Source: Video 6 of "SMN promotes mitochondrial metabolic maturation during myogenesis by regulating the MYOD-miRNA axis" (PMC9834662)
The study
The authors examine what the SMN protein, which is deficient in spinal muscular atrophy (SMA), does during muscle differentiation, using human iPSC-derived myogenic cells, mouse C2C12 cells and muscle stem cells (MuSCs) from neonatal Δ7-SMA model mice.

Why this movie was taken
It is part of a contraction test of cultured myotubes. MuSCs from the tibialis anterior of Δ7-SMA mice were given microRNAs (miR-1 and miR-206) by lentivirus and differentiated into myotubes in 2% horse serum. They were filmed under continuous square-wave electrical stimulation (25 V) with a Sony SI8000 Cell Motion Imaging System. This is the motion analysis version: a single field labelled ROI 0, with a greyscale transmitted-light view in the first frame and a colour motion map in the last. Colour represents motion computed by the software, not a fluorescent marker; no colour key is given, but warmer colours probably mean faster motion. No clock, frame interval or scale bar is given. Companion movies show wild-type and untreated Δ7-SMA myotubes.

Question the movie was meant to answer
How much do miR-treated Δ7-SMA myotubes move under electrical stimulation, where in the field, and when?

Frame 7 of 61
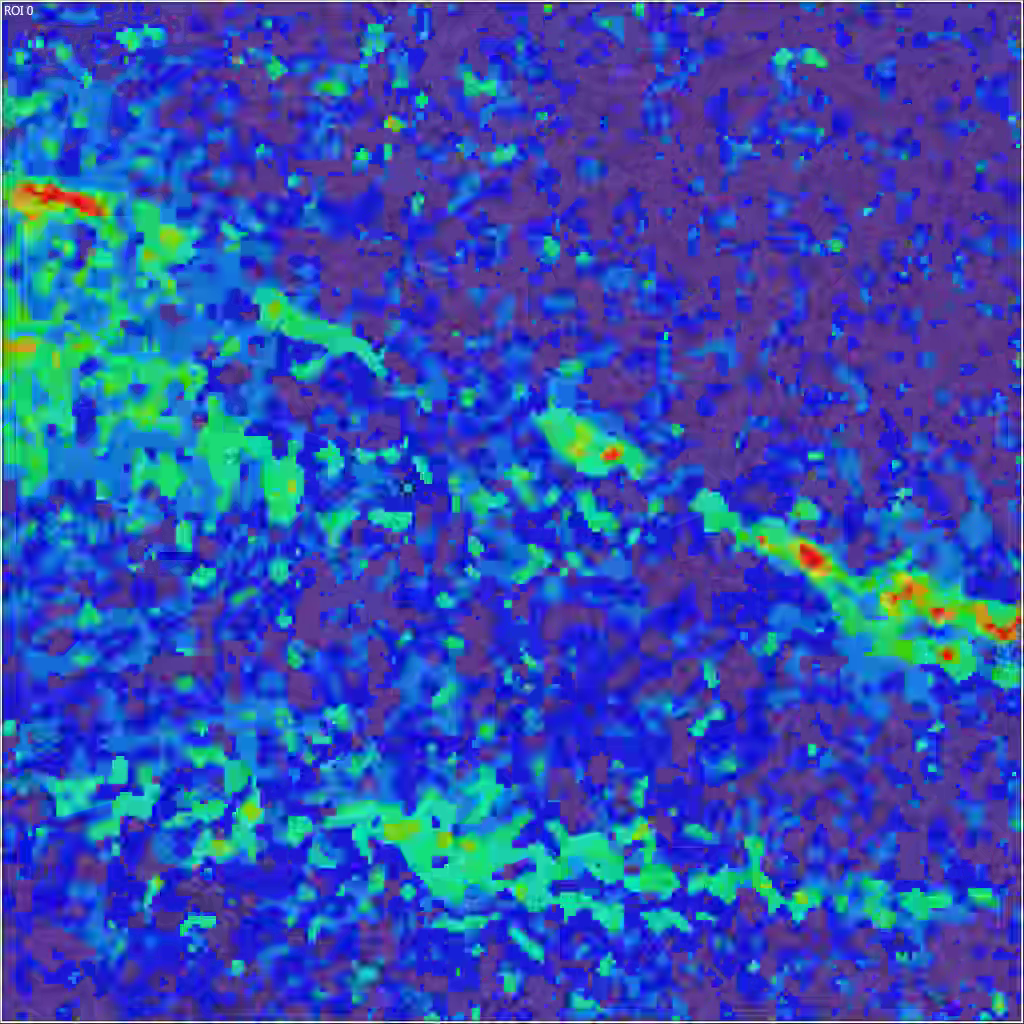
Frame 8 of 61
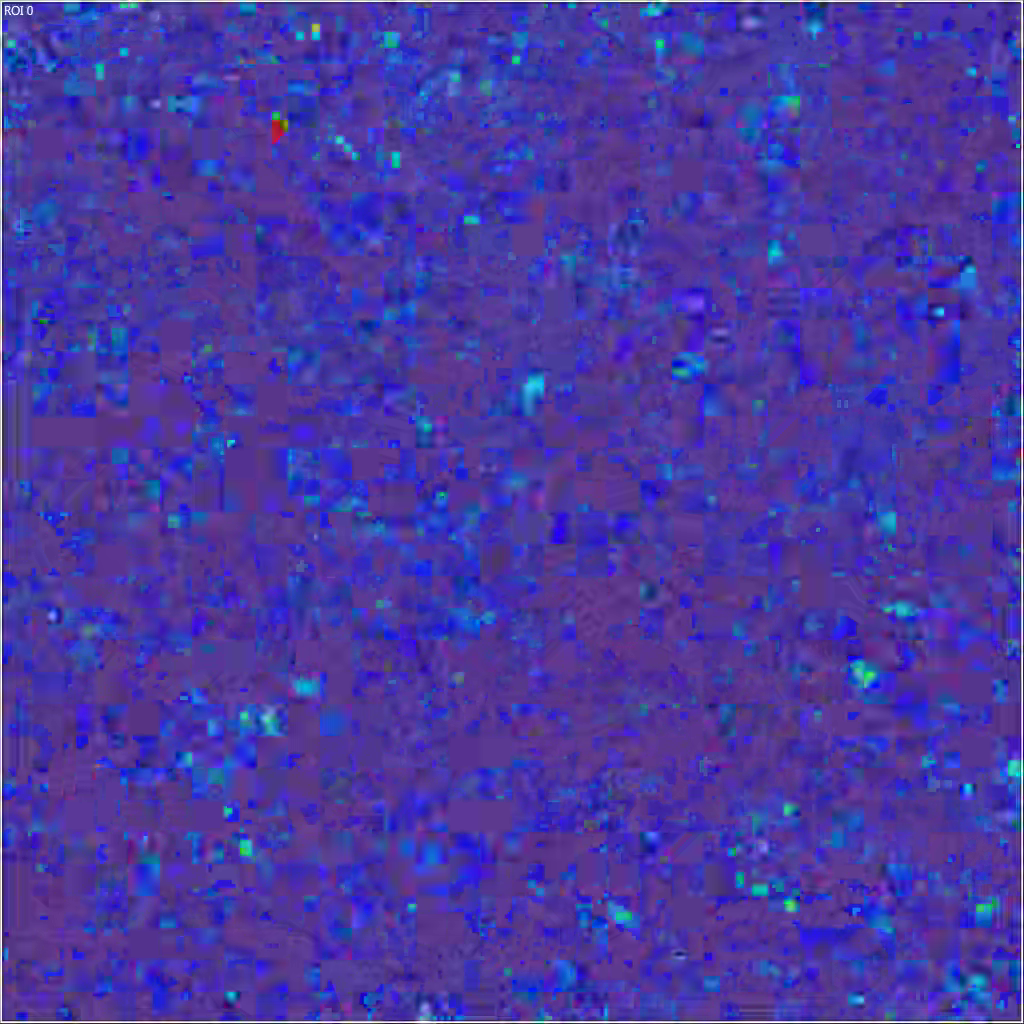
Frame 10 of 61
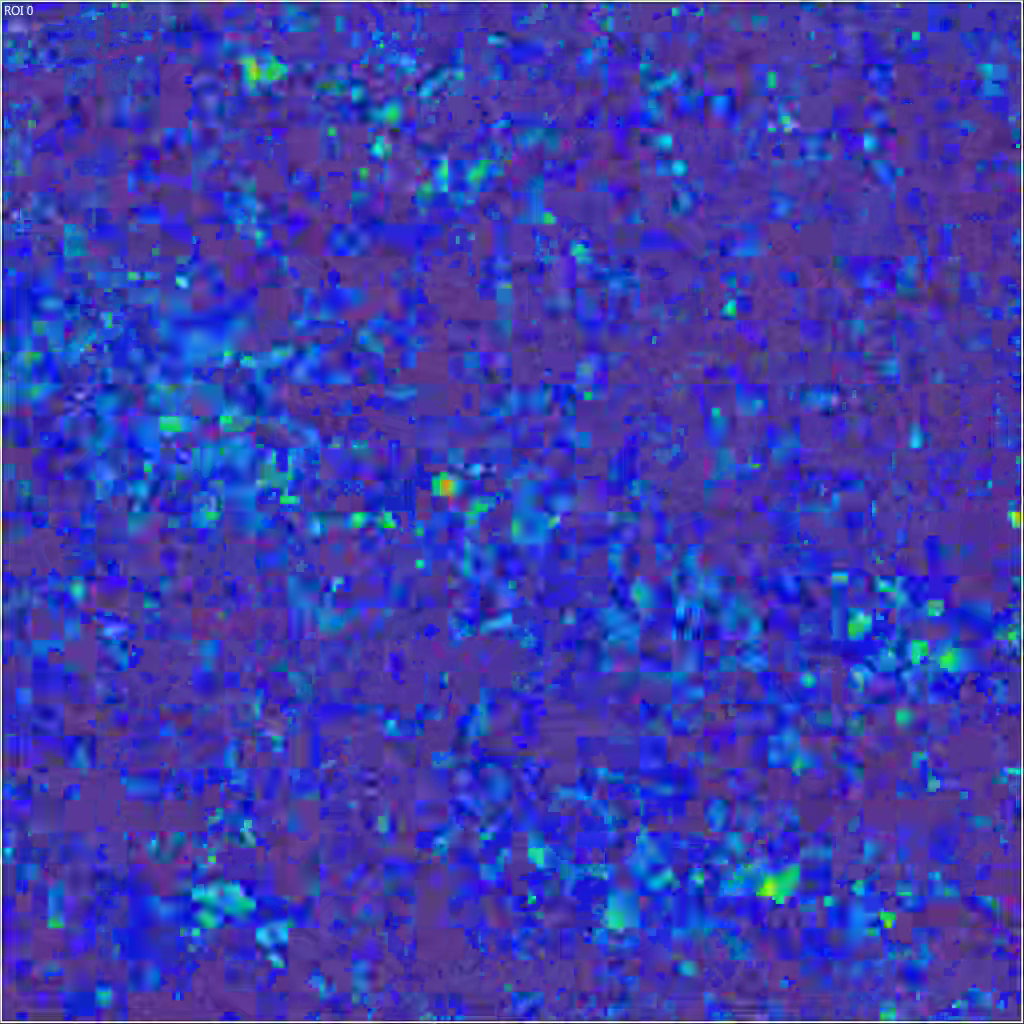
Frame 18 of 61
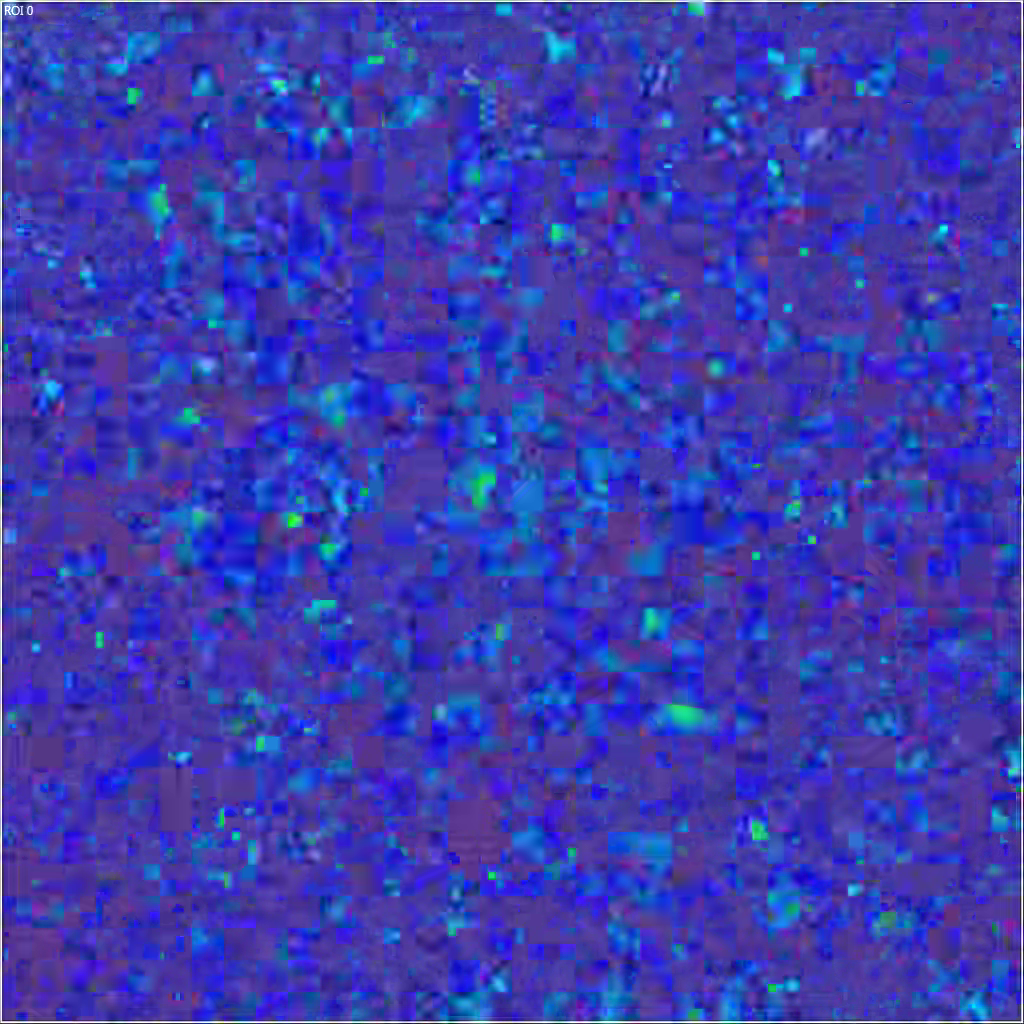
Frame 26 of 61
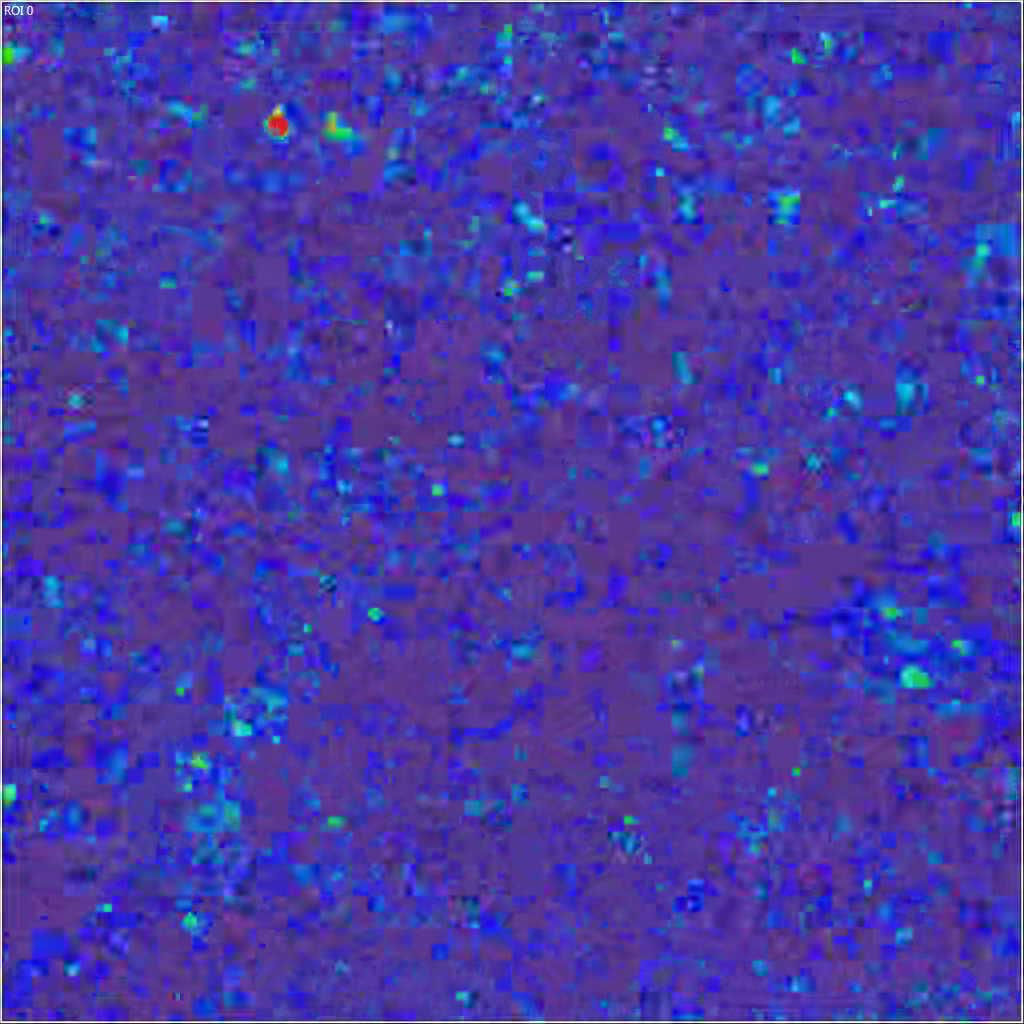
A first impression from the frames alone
The central line contracts on its own schedule, not the shared cycle. Seen: the central line moves along its length at frames 7, 19, 22 and 50. At 19 it is fast while the bundle and lower tube stay near baseline. At 24 and 53 (per the notes) the others lead without it. Gaps of 12, 3 and 28 frames do not fit the roughly 16.5-frame cycle of the other tubes. Known: cultured myotubes can twitch spontaneously, and they differ in excitation threshold. Inference: this line may be firing spontaneously, dropping pulses through a high threshold or slow recovery, or having its fast phase missed by sampling. If it is spontaneous, its motion should not be scored as evoked contraction.

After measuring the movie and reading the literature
The 'independent' muscle tube keeps the shared beat
In the speed map one muscle tube seems to twitch on its own schedule, but the ordinary film of the same cells shows it shifting with its neighbours in all three readable beats, so at most its timing differs slightly within a beat.

Myotubes driven by the same electrical pulses should move once per pulse, though not necessarily at the same instant. The first reader saw one long tube, the central line, move in the speed map when its neighbours did not, and proposed spontaneous firing, dropped pulses or missed sampling.

First, what cannot be tested: there is no trigger record, no pulses-off period and no clock. Locking to the stimulus itself stays open; only sharing of a cycle with neighbours can be tested, for one line, one field and three readable cycles.

The difference in the map is real. The central line scores 28.6 against 2.7 for the others at frame 19, and 2.8 against 14.5 at 24. But the event list was incomplete: of its six strong frames, four (7, 50, 53, 56) are shared and two (19, 22) are not.

The separate schedule fails on the plain film of the same field, V5, where I measured displacement. All five central segments shift in three of three readable cycles, by 0.11-0.56 px, against a median range of 0.055 px in static tiles. Their mean trace agrees with the neighbours' (r=0.79) better than in any of 46 time shifts (p=0.02).

A wild-type control shows how the map can mislead. Two of eight tiles in the V2 map were bright only at frames 10 and 43, skipping the beats between. The matching plain film V1 shows both tiles moving in four of four beats, 0.54-0.86 px. Fast movement can last about one frame, so bright frames do not count contractions.

Several measurements go against a pure sampling account. V6 repeats poorly at 33 frames (r=0.27), while V2 and V12 reach 0.97 and 0.98. The central line agrees with the others less than the bundle agrees with the lower tube (0.92). In one of three V5 cycles, all five central segments step back at 30-31 and none of four neighbours does; three neighbours step at 34, with three central segments stepping again. I infer small timing differences within a cycle, perhaps with an irregular response. V5 compression, changing mostly every five frames, prevents a firm statement and may inflate co-motion; cause and direction of the steps are untested.

The paper scores maximal velocity per field. Figure 7L pictures the central-only moment without comment, and 7M's miR trace is irregular early; Figure S7 has no per-tube trace. Pulse-synchronised myotubes with a few spontaneous ones are known in C2C12 (PMC3534077). What may be new is only a few frames' timing difference in this field. The independent schedule is best treated as mainly a sampling artefact.

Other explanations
Spontaneous firing on top of or instead of evoked beats (about 10%): against, co-motion in 3 of 3 cycles; for, central-only frames 19 and 22 and the early step at 30-31. Extra spontaneous twitches cannot be excluded without pulses-off film. Dropped pulses from high threshold or slow recovery (about 5%): against, displaced in 3 of 3 readable cycles; V5 frames 1-9 are frozen by encoding and cannot be scored. Irregular pulse train or irregular whole-field response as main cause (about 10%): for, bundle and lower tube are irregular too (lag-33 r 0.17-0.48) and Fig 7M's miR trace is irregular before about 7.5 s; against, the lower-left tube is regular in V6 (r=0.89), and it cannot give tube-to-tube differences alone. Passive towing of the central line (about 5%): may add to co-motion, but the line moves without neighbours at V6 19/22 and V5 30-31, so it has motion of its own. Pure display or compression artefact: rejected for V6 19/22/24, where motion follows the tube and the control box is flat; not fully rejected for exact V5 timing.

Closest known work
Nearest: PMC3534077 (opened, passages): C2C12 myotubes under 1 Hz pulses contract in step with the pulses, about 80% respond, and a few contract spontaneously without stimulation. Same: shared beat with differences between tubes. Differs: no within-cycle timing per tube, no SMA cells. PMC8534131 (opened, passages): iPSC-derived DMD-model myotubes at 1 Hz scored by displacement and contraction efficiency; no desynchrony in passages read. PMC6695424 (opened by keyword, no match). PMC7511828 (abstract only): motion vectors in cardiomyocyte sheets. Left as new: only the possible few-frame, cycle-to-cycle timing difference in this one field.

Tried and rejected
Phase folding as proof of locking: too few events (p=0.056; 0.26 for the reader's frames). Sinusoid fits to V5: best periods 15.5-16.75 frames but R2 0.32-0.66, support only. V5/V6 alignment: mean spatial r best at lag 0 (0.49), but lag -3 is close (0.46), and single frames such as V5 29-31 have no clear V6 partner; alignment is good to a few frames only. V1 tile (500,800), picked as static, moved 0.21-0.26 px with the beats, so it is not a clean control; the other, (700,900), moved at most 0.037 px. Frame rate from Fig 7L/7M: inconsistent, not pursued. Figure file for pixel matching: none found, so matching is by eye.

